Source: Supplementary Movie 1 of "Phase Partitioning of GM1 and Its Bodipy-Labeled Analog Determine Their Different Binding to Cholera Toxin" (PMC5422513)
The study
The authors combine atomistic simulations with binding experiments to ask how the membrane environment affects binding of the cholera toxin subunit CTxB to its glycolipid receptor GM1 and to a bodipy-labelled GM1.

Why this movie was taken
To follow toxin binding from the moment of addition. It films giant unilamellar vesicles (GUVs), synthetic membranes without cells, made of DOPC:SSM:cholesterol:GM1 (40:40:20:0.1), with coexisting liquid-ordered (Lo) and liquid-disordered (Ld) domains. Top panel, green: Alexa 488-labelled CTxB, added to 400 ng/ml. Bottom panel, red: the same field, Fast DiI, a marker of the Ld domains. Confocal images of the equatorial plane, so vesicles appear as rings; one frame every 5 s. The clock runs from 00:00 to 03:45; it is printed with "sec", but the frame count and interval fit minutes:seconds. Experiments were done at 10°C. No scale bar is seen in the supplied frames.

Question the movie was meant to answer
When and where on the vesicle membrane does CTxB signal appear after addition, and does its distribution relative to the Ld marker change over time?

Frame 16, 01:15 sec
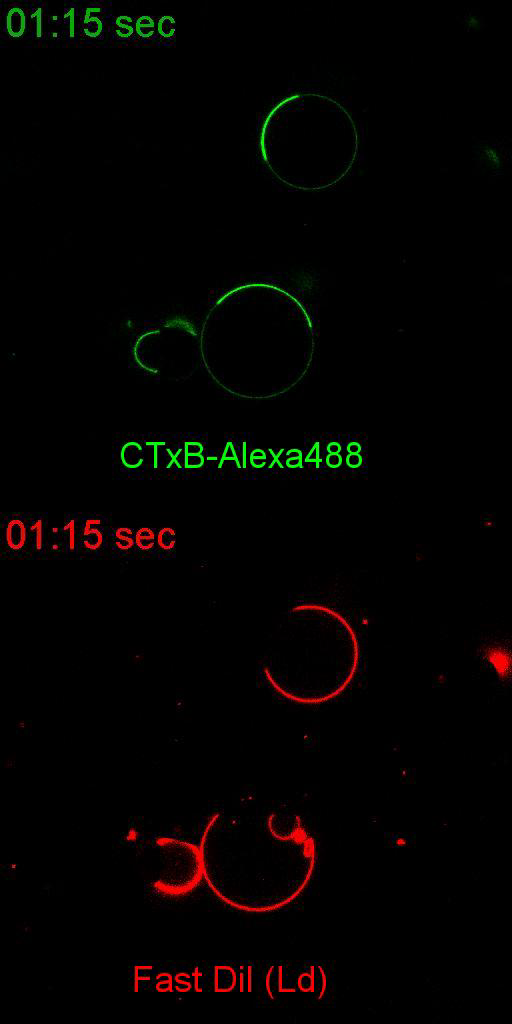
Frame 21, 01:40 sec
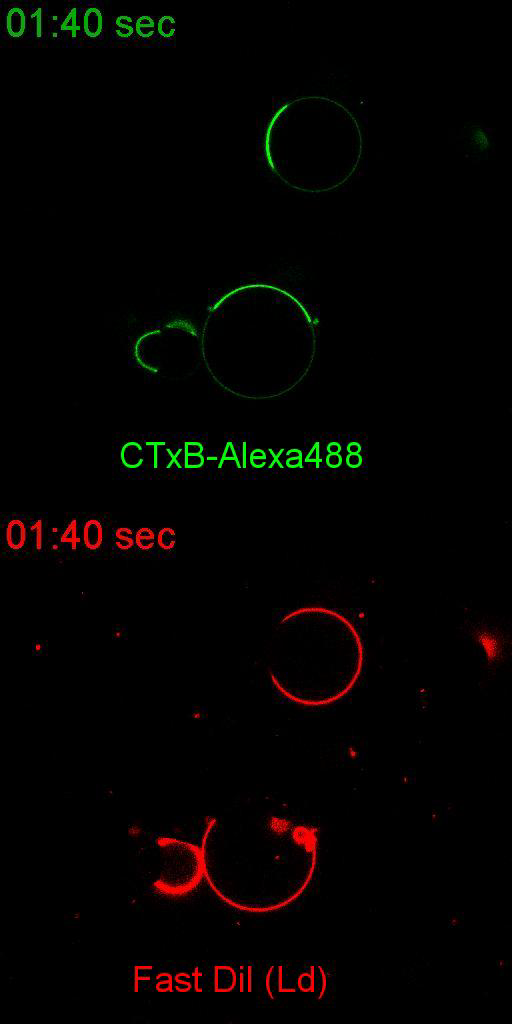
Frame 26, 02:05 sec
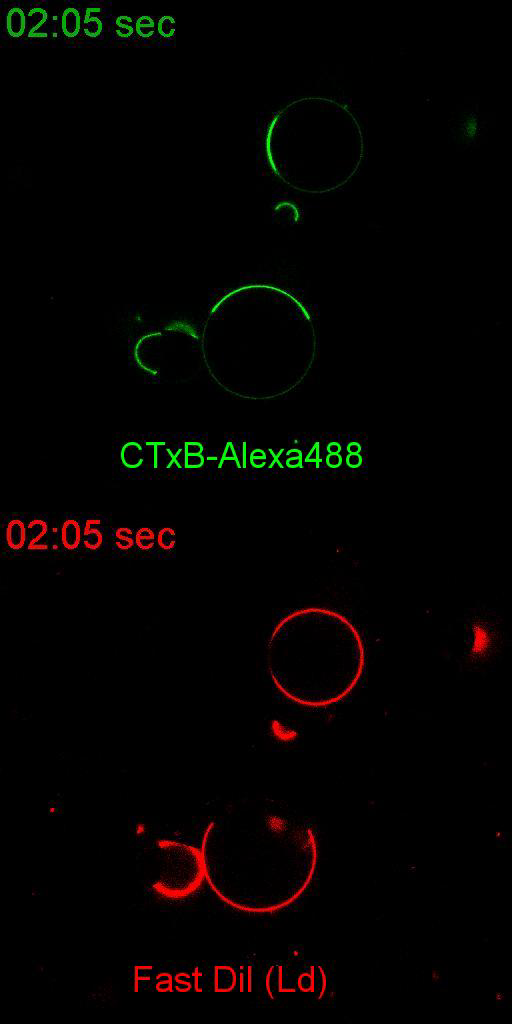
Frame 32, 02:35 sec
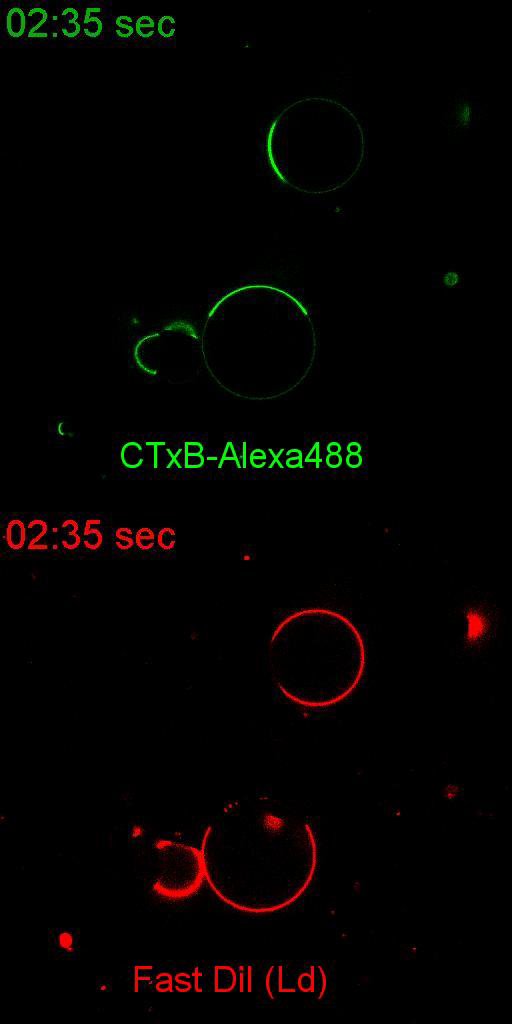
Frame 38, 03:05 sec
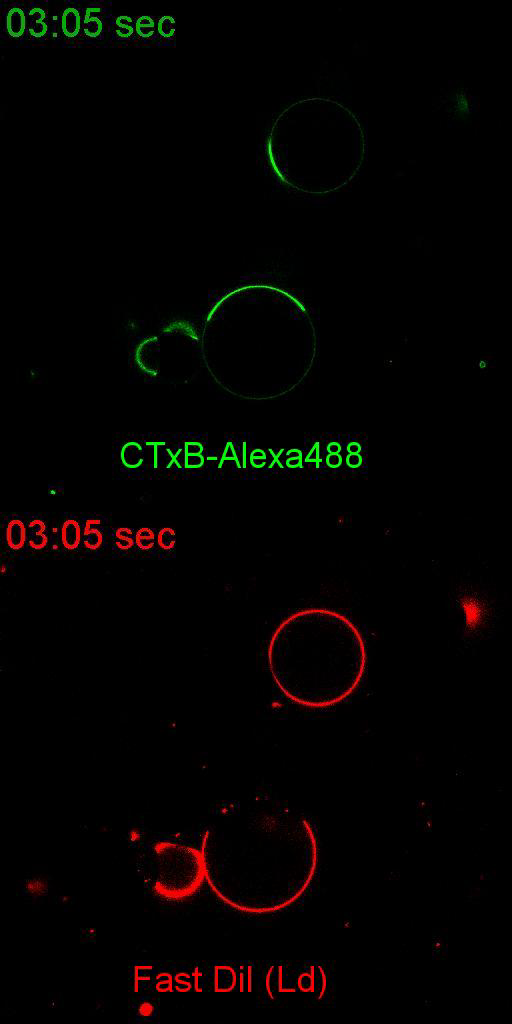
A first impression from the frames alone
CTxB fades from Ld while the Lo signal holds. Seen: after its peak at about 65-75 s the weak CTxB outline on Ld falls by about 40% on both large vesicles, while Lo on the lower vesicle stays level and Fast DiI on the same Ld arcs stays bright. Established: a CTxB pentamer with fewer bound GM1 is held less tightly. Inference: pentamers on sparse Ld GM1 may detach once free toxin runs low, or may diffuse into Lo and be trapped. Complete transfer to Lo should noticeably raise the Lo signal, because Ld covers more of the outline; the lower vesicle shows no such rise, which favours loss to solution unless bleaching hides the gain. Bleaching balanced by continued binding only in Lo, or a fading constant background that matters more for the weak signal, could also explain it.

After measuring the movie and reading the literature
Toxin signal fades on disordered membrane only
After cholera toxin binds to two-phase vesicles, its weak signal on the disordered membrane falls by about 40% in two and a half minutes on both large vesicles while its strong signal on the ordered membrane does not, and the movie cannot tell whether the toxin moves, detaches or is bleached.

The cause of this fade cannot be settled from the movie: there is no bleaching control for the toxin dye, no washout and no raw data. The fade itself is real in the recorded signal.

When cholera toxin B is added, it lights the ordered (Lo) domain strongly and the disordered (Ld) membrane faintly. On fixed Ld arcs the signal then falls from 119 to 71 and from 117 to 69 between frames 14 and 46, on 2 of 2 large vesicles, at nearly equal rates. A third, small vesicle agrees but is close to noise. The Ld marker on the same membrane and the vesicle size hold steady. The fading line keeps its width, which argues against a subtracted offset. An unknown display gamma could still shrink the 40% to about a quarter.

The ratio of Ld to Lo first rises, from 0.16 to about 0.22 on the lower vesicle and to about 0.18 on the upper, and then falls to 0.11 and 0.09. Lo is the key to the cause. On the lower vesicle's clean Lo sector it is level, 572 to 565, as the first reader said; only a neighbouring sector that began dim rises, 448 to 631. On the upper vesicle Lo rises 14% early and little after.

These facts fit several stories. If Ld toxin moved into Lo, the clean sector should gain unless bleaching hides it; estimated total toxin drops 10-15%, and the assumed domain shape moves this between -18% and +1%. Detachment from Ld explains a level Lo directly. Bleaching with refilling on Lo also does, if the two balance. I had taken a briefly scanned visitor with low Ld as evidence against bleaching, but a resident vesicle was equally low from the start, so that test fails. I put sorting into Lo at about 35%, detachment at 28% and balanced bleaching at 25%.

The cell-derived vesicle movie ends while binding still rises, so it neither repeats nor refutes the fade.

The paper does not report the fade. It argues from this movie that toxin binds Lo without obvious initial Ld binding, and Figure 3 stops at 10 s. Its main point stands: Lo dominates from the first positive frame. The nearest known result I opened is that pentavalent toxin prefers ordered membrane whereas a one-site mutant does not (PMC8402489). What remains as new is a minute-scale time course, in one movie and two large vesicles, that I did not find in print.

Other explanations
1. Net detachment from Ld to solution, Lo held by more GM1 contacts: about 28%. For: clean Lo flat, total down 10-15%; background green falls from 0.90 to 0.08 by frame 14. Against: display background is clipped, so free toxin is unmeasured; no washout.
2. Bleaching in both phases, refilled from solution mainly on Lo: about 25%. For: no Alexa 488 bleaching control; clean Lo is level. Fast DiI stability does not test another dye. Against: needs nearly exact balance for two minutes. My evidence against it from a briefly scanned visitor (Ld/Lo about 0.08, frame 24) fails as a test: the small resident vesicle, scanned throughout, already had about 0.07 in frames 13-16, so vesicles simply differ.
3. Temperature (warm drop, then recooling sharpens partitioning): about 8%. Red in Lo on the lower vesicle shows no trend (3.7-10.7) but is too low to be sensitive.
4. Display offset, background or focus as sole cause: about 4% (16 against).
Polarisation does not explain the Ld fade, since angles were fixed; it may add to Lo differences with angle.

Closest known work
Nearest opened: PMC8402489 (review): pentavalent CTxB prefers ordered domains in GPMVs, while a mutant binding one GM1 binds both phases equally. Same: valency-based sorting to Lo. Differs: outcome only, no minute-scale Ld loss in the parts read. Left as new: the time course on two vesicles.
PMC5422513 (opened, source): same movie; early Lo preference stated, later Ld fade not.
PMC2705791 (opened): Shiga toxin B reorganises lipids in planar membranes; no Ld toxin fade in the passages read.
PMC12188407 (opened): AB5 toxins recognise dense glycans superselectively; supports density-dependent hold in principle, on glycopolymers without phases.
PMC5458942 (opened): CTB and GM1 liposome shape; no such kinetics in the passages read.
Bacia 2005 and Hammond 2005: seen as citations only, not read; Bacia 2005 is credited by the source with suggesting Ld-to-Lo movement.

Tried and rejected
Withdrawn on rechecking: (a) a general Lo gain of 12% on the lower vesicle, which is confined to one initially dim sector; (b) the briefly scanned visitor as evidence against bleaching. Rejected as sole cause of the fade: offset, focus, bleed-through, Lo clipping on the lower vesicle, polarisation. The upper Lo domain turns away, so its late frames were not used for Lo. First Video2 fit was unreliable and replaced. Decay shape does not discriminate: pure exponential suffices for lower, plateau fits upper better.

